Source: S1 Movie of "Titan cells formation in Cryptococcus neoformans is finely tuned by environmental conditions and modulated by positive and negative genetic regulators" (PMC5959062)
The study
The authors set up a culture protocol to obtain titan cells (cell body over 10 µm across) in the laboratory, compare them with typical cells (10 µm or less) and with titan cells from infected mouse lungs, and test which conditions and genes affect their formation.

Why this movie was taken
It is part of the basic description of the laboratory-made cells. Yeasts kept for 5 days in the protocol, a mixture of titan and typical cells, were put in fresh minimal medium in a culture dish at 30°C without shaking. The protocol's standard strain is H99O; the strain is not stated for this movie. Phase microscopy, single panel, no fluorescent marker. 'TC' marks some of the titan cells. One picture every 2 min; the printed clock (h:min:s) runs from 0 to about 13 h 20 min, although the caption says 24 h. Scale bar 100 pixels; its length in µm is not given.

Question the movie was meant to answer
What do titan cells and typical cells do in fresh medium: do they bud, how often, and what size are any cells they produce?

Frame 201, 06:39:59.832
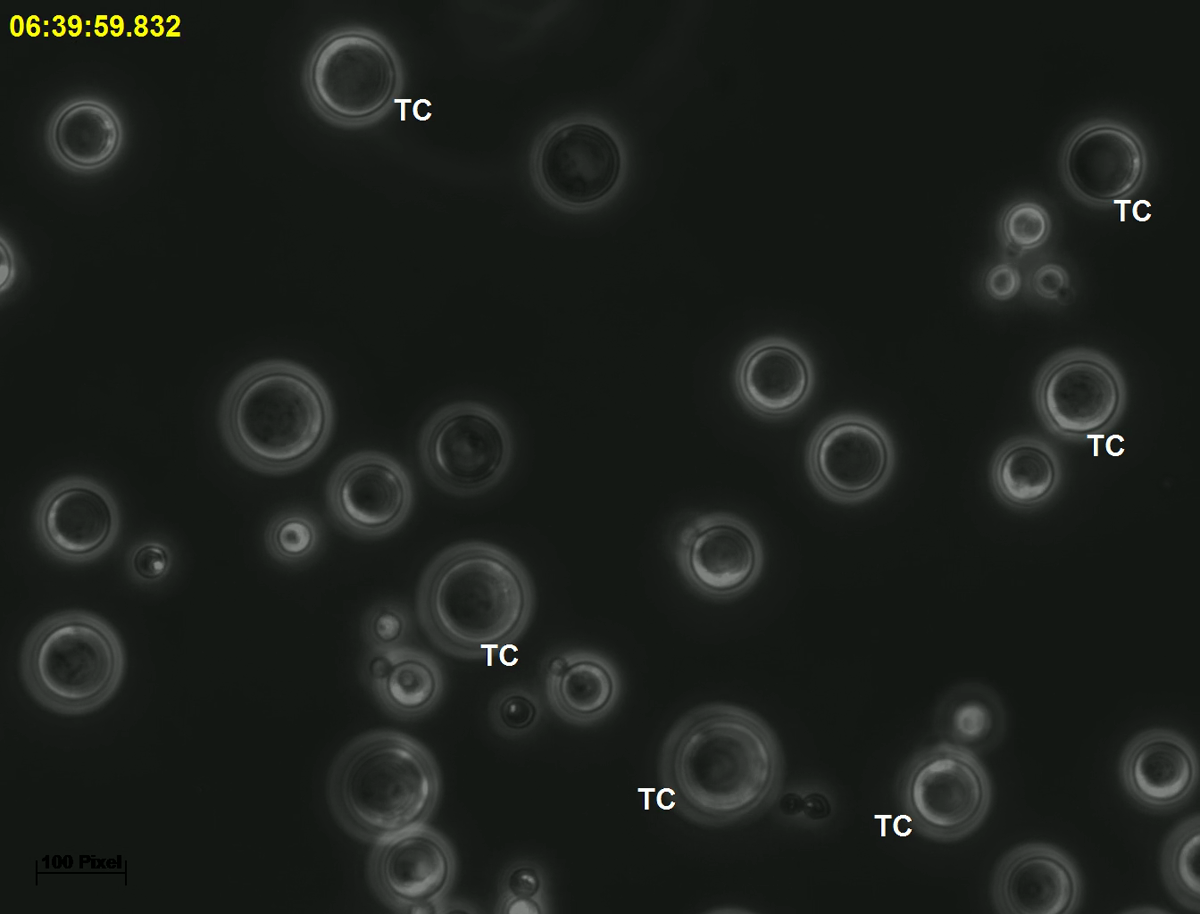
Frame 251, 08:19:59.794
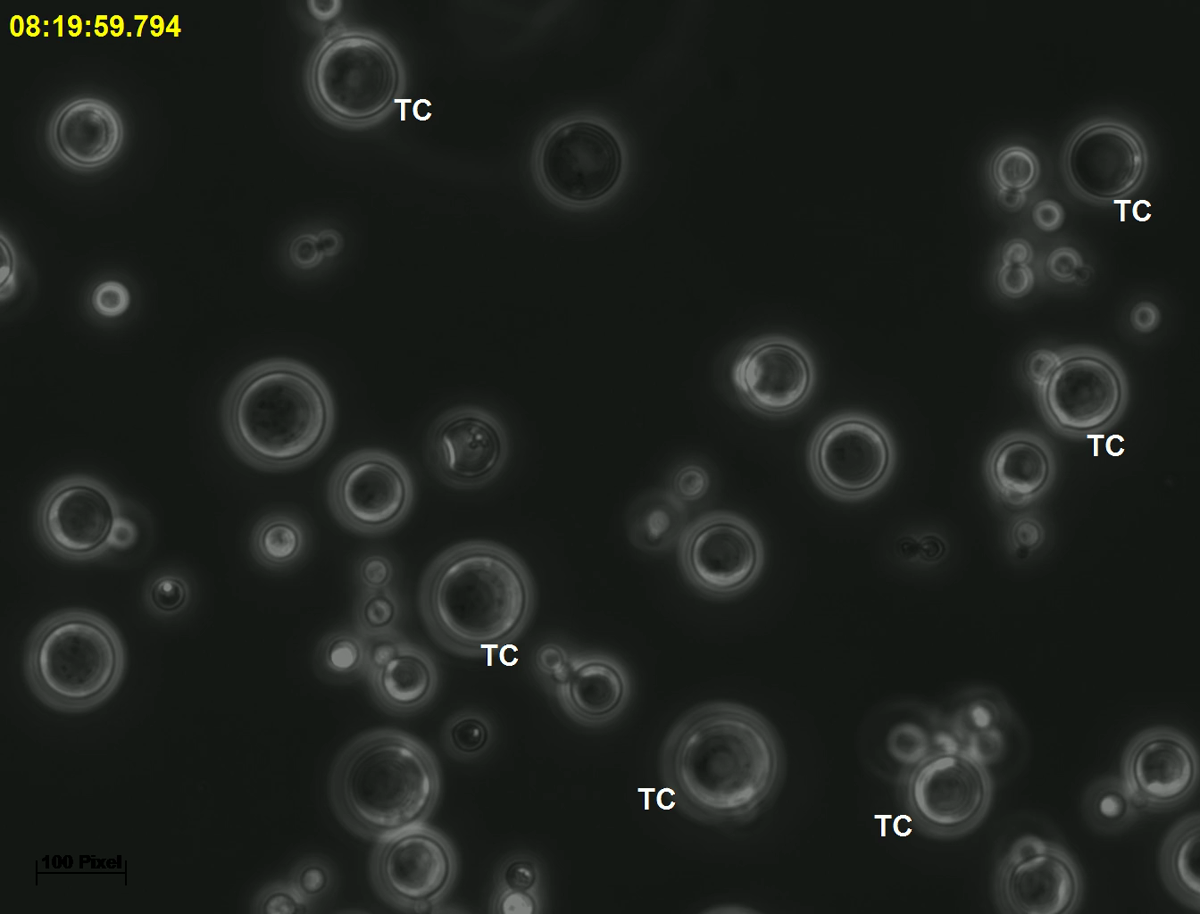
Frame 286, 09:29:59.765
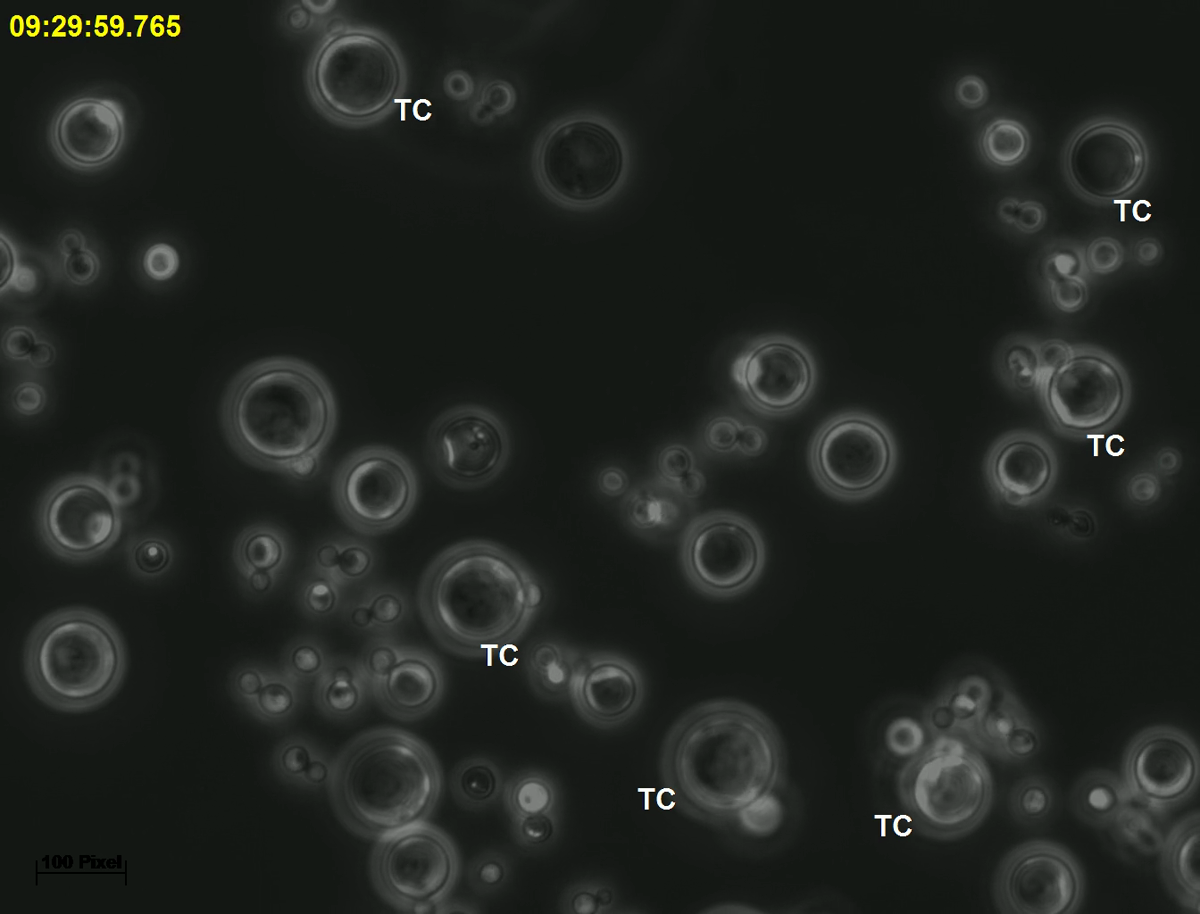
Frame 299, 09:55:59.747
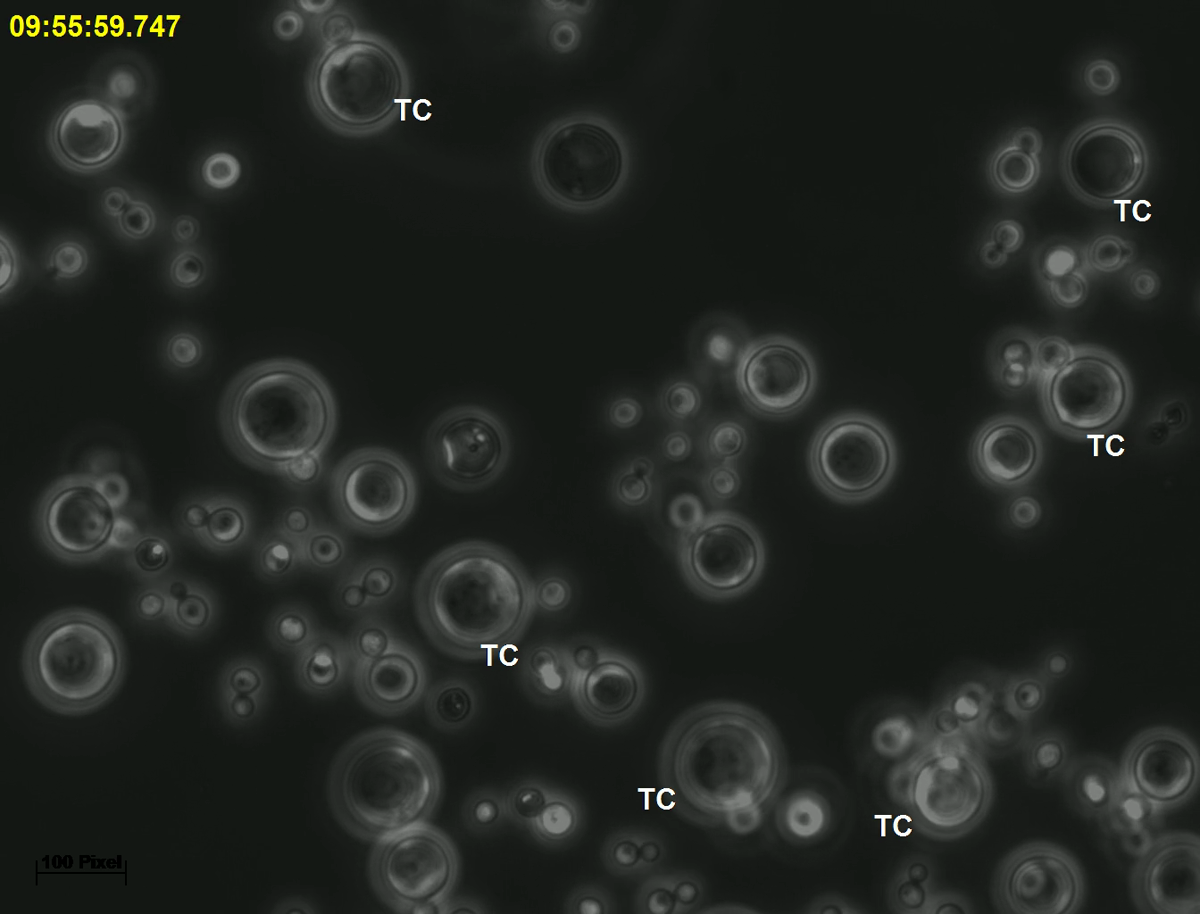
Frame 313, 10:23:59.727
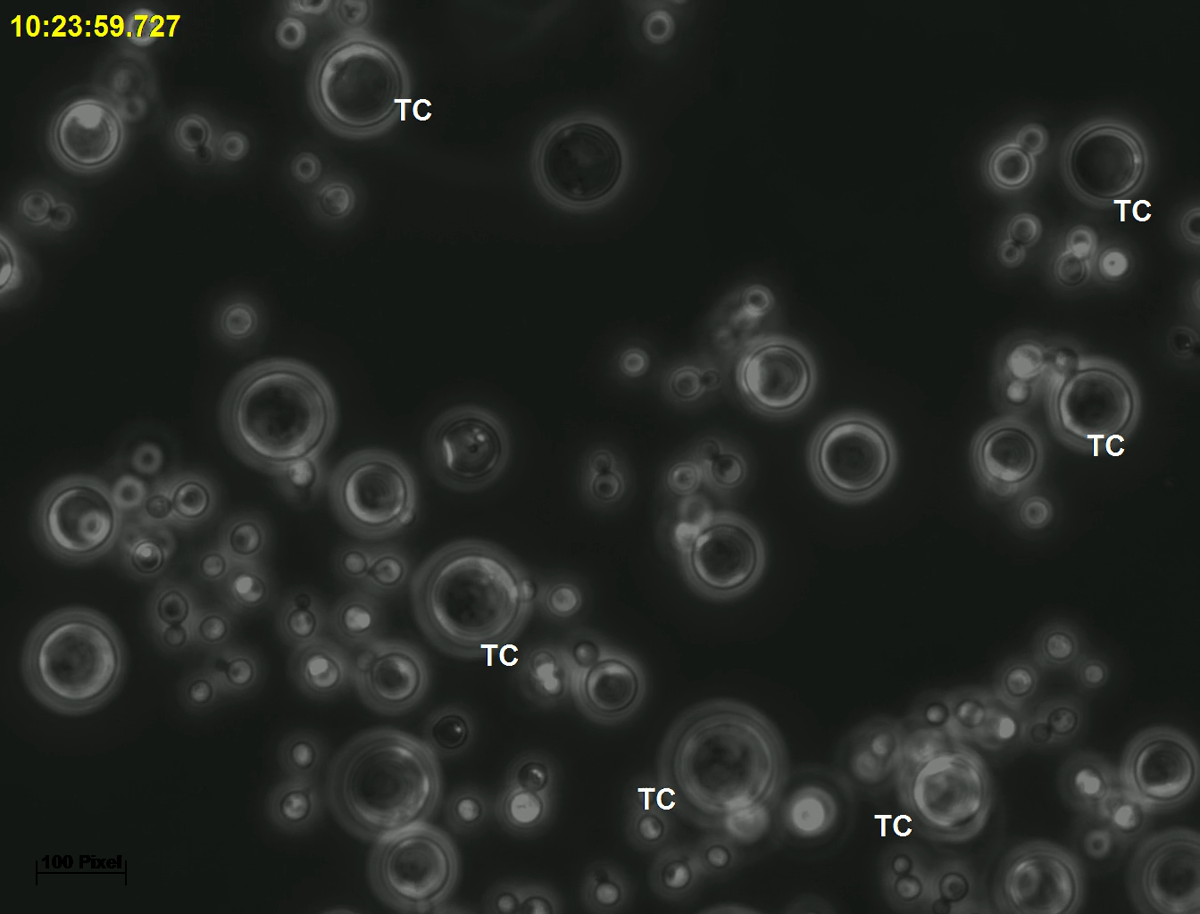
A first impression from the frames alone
Daughters seem to leave at a similar absolute size whatever the size of the mother. In the close-ups, daughters leaving a titan, a mid-sized mother and a much smaller typical mother look alike in width, although the mothers differ about two-fold in diameter. Visible bud-to-release times also overlap. This would fit bud growth limited by a timer or by local delivery capacity and not scaled to mother volume (inference). It differs from 'titan daughters are smaller than titans', because it says bud size is nearly decoupled from mother size.

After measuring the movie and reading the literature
Giant yeast mothers release nearly standard-sized daughters
In 17 measured daughters of 11 yeast mothers, a mother about twice as wide released a daughter only about a tenth wider, and the roughly one-hour time from visible bud to release did not depend on mother size; the very smallest and largest mothers could not be measured reliably.

Tests I could not run come first. The movie has no z-stack, no septin marker and no scale in micrometres, so it cannot tell a bud timer from a bud sizer or from limited delivery. None of the eight daughters of the smallest, one mid-sized and the largest original mother gave a good wall fit, so what follows concerns mothers of 45-88 px.

Does a titan make a bigger bud than an ordinary yeast? Within that range, hardly. I followed mothers through their budding and fitted the dark wall ring, with overlays. The three mothers named by the first reader are 45, 61 and 88 px wide; their daughters leave at 26-28, 27 and 26-30 px. Over 17 daughters of 11 mothers the log-log slope is 0.16 +- 0.08; in a selected set of 14 daughters at release, 10 mothers, 0.14, 95% 0.04-0.30, or about 0.18 with two omitted cells restored. Proportional growth would be 1. The fit follows growth of a single bud by 1-2 px, so it would see doubling. Bud-to-release time is 62 +- 17 min and unrelated to mother size (30 buds, 14 mothers), read by eye.

Against strict decoupling: an outer-edge measure with out-of-focus daughters gives slope 0.48 +- 0.20 (32 daughters), unreliable but not refuted; later daughters of the largest left cell look wider; and two cells of 27-28 px make buds of only 23-24 px. So the relation is weak, perhaps saturating, not absent.

In S2, with cells from mouse lungs, two daughters of one titan are about 1.2 times as wide as two daughters of typical mothers, although mothers differ 2.4-fold. A second titan fitted poorly. S3 was not measured.

The cause is inferred. Similar buds in similar times mean supply to the bud does not follow mother volume. In giant baker's yeast, budding time is also invariant, yet daughter volume strongly follows mother volume, so a timer alone is not enough here. Daughter size varies less than bud time and does not follow it (14 daughters), which leans to a sizer, but release through capsule is not cytokinesis.

The source paper states typical-sized titan daughters and plots bud intervals; others say the same of giant cells. What remains new is the graded, weak slope in these cells and its contrast with baker's yeast. It is a modest, quantitative extension of a known fact.

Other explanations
1) Bud sizer (division at a critical bud size). For: size CV about 5%, duration CV about 27%; size does not follow duration (rho -0.10, 14 daughters). Against: duration noise is inflated by reading by eye and by release through capsule, which is not cytokinesis. About 0.35, untested. 2) Focus and selection: only in-focus daughters were accepted, and those dropped (M1, M11, some of M16) lie at the ends of the size range and lean towards positive scaling. May raise the slope to about 0.5 over the full range, but not to 1. About 0.2 that it changes 'nearly decoupled' to 'moderately scaled'. 3) Daughter size set by reduced ploidy of titan daughters: compatible, not testable here. 4) Capsule holds buds until a common size: M3's first bud stayed about 112 min yet was only about 22 px, one case against. About 0.1.

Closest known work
Nearest, opened: PMC6303054, giant S. cerevisiae: budding duration invariant with mother volume (95 min), the same as here; daughter volume strongly correlated with mother volume and bud sizer rejected, different from here. Opened: PMC5959062 (source): normal-sized titan daughters, no mother-daughter relation. PMC9426920: C. gattii titan daughters resemble ordinary yeast in size (text and Fig 5 legend), no per-mother relation. PMC2887474: giant cells bud small daughters at replication rates similar to in vitro. PMC2887476: titan daughters small, perhaps haploid. PMC5959070: ploidy of titan daughters. Opened only as passages, not in full. Search summaries only: PMC4429581 (model of a daughter sizer), PMC7289848 (septin ring diameter rises with cell volume). Left as new: the graded, weak slope between mother and daughter size in Cryptococcus.

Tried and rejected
Loose ring fit: false rings of 16 or 48 px in many daughters, replaced. Accepted fits: contrast score at least 2.2 with good overlay; two above threshold (M15 second, M7 second) were removed because the ring was visibly misplaced. Outer half-maximum edge: rejected as main measure, result reported (slope 0.48). At-release set was selected by hand; effect of the two omitted cells reported (about 0.18). M6's daughter was measured about 16 frames after release and is in the 17 but not the 14. M6 granddaughter fits failed. Duration does not predict size. S3 not measured.

